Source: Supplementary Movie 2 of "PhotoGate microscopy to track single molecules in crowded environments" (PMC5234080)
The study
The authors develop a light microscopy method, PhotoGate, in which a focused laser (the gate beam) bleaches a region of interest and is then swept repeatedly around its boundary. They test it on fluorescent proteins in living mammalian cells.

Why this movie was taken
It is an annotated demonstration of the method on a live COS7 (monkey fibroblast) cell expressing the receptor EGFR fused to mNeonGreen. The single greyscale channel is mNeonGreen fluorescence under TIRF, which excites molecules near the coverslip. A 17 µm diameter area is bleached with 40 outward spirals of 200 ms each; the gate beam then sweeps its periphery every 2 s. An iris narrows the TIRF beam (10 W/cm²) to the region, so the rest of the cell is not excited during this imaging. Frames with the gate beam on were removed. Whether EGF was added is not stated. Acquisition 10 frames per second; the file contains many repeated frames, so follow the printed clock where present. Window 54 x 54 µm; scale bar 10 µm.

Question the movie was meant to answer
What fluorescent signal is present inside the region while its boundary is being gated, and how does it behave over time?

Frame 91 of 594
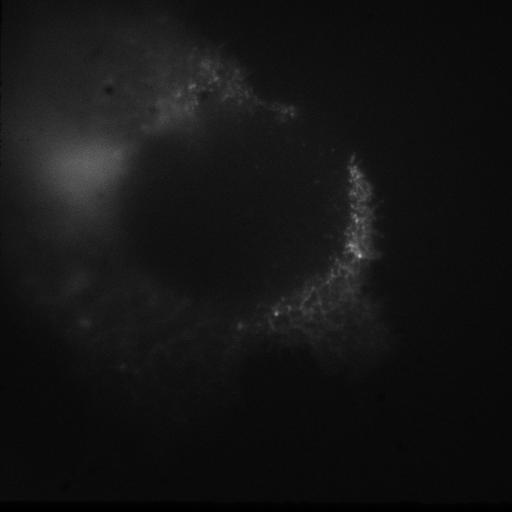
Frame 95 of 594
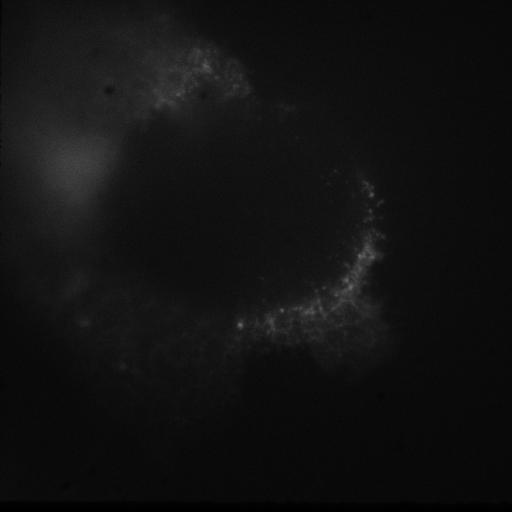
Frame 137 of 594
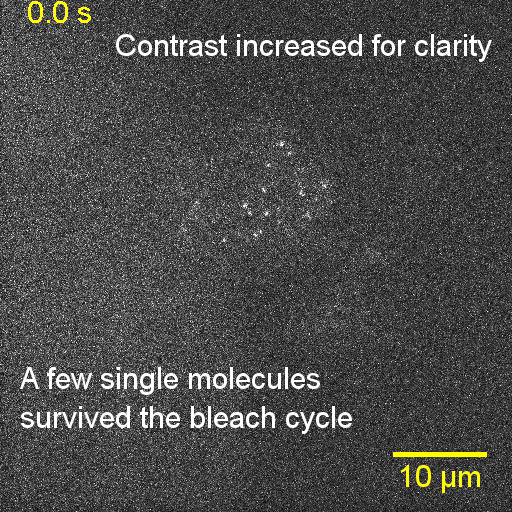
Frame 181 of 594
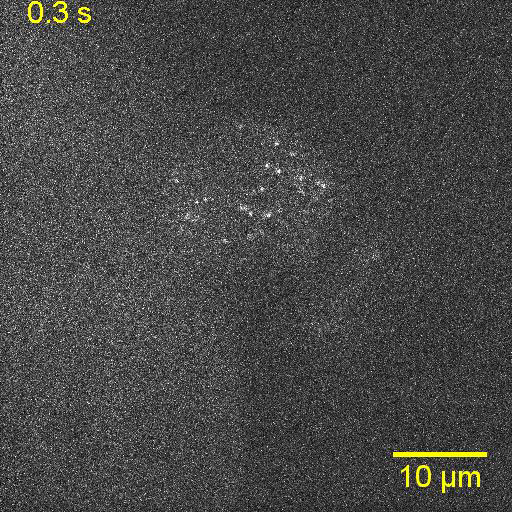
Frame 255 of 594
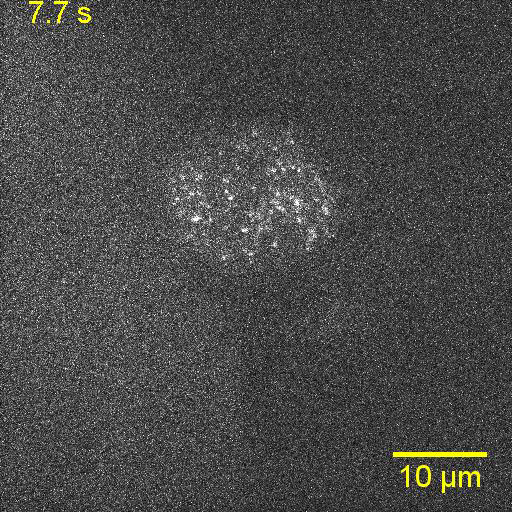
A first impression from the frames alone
Visible EGFR-mNeonGreen triples within about 3.5 s of bleaching, with no inward front. Seen: separate spots rise from about 20 to about 60 by roughly 3.5 s on the printed clock (frames 137, 187, 203, 220), and the interior brightens together with the rim. Established: a receptor diffusing at about 0.1 µm²/s covers only about 1 µm in that time, so refilling from the sides should start at the edge. GFP is known to recover from dark states within seconds of strong bleaching. Inference: many receptors counted as bleached were probably only dark and returned. Rapid intracellular delivery is the main alternative. If dark-state return is right, the sparse population is largely original receptors re-emerging, not rare survivors or newcomers as the captions imply.

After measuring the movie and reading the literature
Bleached membrane patch refills without a clear front
In one filmed cell, single fluorescent receptors doubled within seconds of imaging a bleached patch, at its centre as well as its edge, which simple sideways drift cannot explain for the centre, although about half of the gain was near the edge and its cause was not tested.

The cause could not be tested: no fixed-cell, purified-protein or dye control exists among the movies. What follows is one cell and one bleach, with partial checks in others.

The rise is real. Strictly detected spots go from 23 in the first 0.3 s to 49 at 3.5 s and 54 at 9-10 s, with about half a false spot per frame. That is a doubling, not clearly a tripling. The time is imaging time; a dark wait of about 2 s probably preceded it.

There is no sharp inward front. At 3.5 s spot density is the same from edge to core, 0.24-0.26 per square micrometre, and intensity climbs in every zone from the start. But 'interior and rim alike' is too strong. About half of the added spots lie in the outer 1.5 micrometres, where density rises 3.5-fold; the deepest zone began denser and gains only 1.3-fold, and its intensity settles more slowly. Track starts deeper than 3 micrometres (20) and shallower (46) occur at similar rates per area, yet another tracking run allows a twofold gradient.

Ordinary lateral diffusion still fails for the core. A model using the paper's values falls by more than four orders of magnitude from edge to centre, and in the authors' own simulation the core is empty 3-4 s into imaging. The model also overshoots the measured edge density about 85-fold, so only its shape counts.

Other movies are mixed. Ungated Movie 7 brightens at centre and edge together but is uncalibrated. In gated Movie 8 the increase is mainly within 6 micrometres of the edge. Movie 6 recovers edge-first, though it could not show so small a return.

I favour dark-state return for the deep part (about 50%), because mNeonGreen switches under blue light alone and GFP recovers where influx is impossible. Intracellular delivery (about 25%) cannot be separated from it; survivors and blinking (15%) and lateral entry (10%) remain. Sudden onset of isolated spots fits (60 cases), but only 8 were deep and detection favours jumps. Gate sweeps do not reactivate molecules.

Scale matters: against the paper's average density the visible spots are under 0.1% of receptors. The paper displays sparse-then-crowded frames (Supplementary Fig. 5b) and explains entry by diffusion. Figures 1, 2 and 4 were not opened. Reversible bleaching is known; a depth profile in this method is the only addition, and a fixed-cell control would decide.

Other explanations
(a) Delivery from ER, vesicles or other intracellular membrane, about 25%. For: reticular and perinuclear signal is visible during the bleach (frames 67-95); fast three-dimensional entry could be weakly graded. Against: spots move like membrane receptors, D about 0.11 um2/s (biased by capped linking); a swept beam should bleach the whole depth (inference). A D of 0.5 in the 2D model still gives a >100-fold gradient. Not separable from dark-state return here.
(b) Lateral diffusion past the gate, the paper's account: about 10% as main source of the core rise, but plausible for the edge half of the gain. For: edge-weighted gain, edge drop at each sweep. Against: flat final profile, diffusion model, authors' simulation with an empty core 3-4 s into imaging.
(c) Survivors, blinking, broken tracks or small focus change, about 15%. For: the deep zone was populated from the first frame in Movies 2 and 8; loose-threshold spot amplitude rises 21.5->29. Against: strict-threshold median amplitude does not rise, yet the count doubles.
(d) Display change: unlikely; far background median 79.3->79.5, though background beside the cell rises slightly (62.6->65.7), subtracted in a check.

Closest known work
Nearest: PMC6031688 (opened by passages): mNeonGreen switches dark/bright under 488 nm alone in bacterial PALM. Same fluorophore and single-molecule return; differs in cells, light dose and no gated tracking. PMC4169462 (opened by passages): 6.5-16% recovery of H2B-GFP after whole-nucleus bleaching from photoswitching; same artefact class, different protein, ensemble signal. PMC10257147 (opened by passages): TOCCSL errors with bleaching treated as irreversible; same method family. PMC5234080 (source, opened): shows the rise, attributes entry to lateral diffusion. Left as new: only the depth-resolved measurement in one PhotoGate movie, with partial support from a second.

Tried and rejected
First spot threshold (about 15 false spots per frame) replaced. First onset profile swamped by neighbours, replaced by isolated births. Gate-driven reactivation: tested, came out against. Movie 8 first mask included a scattered-light tail, replaced by a circle. Movie 8's density at 8-12 um being maintained to 50 s is not used as proof: diffusion could arrive by then. Movie 7 has no pre-bleach reference and saturates. Onset extrapolated to the start of light does not separate light-driven from spontaneous return. Movie 6 cannot detect 0.1%. My earlier draft called the observation confirmed and gave 65%; the depth-by-depth gains do not support that.

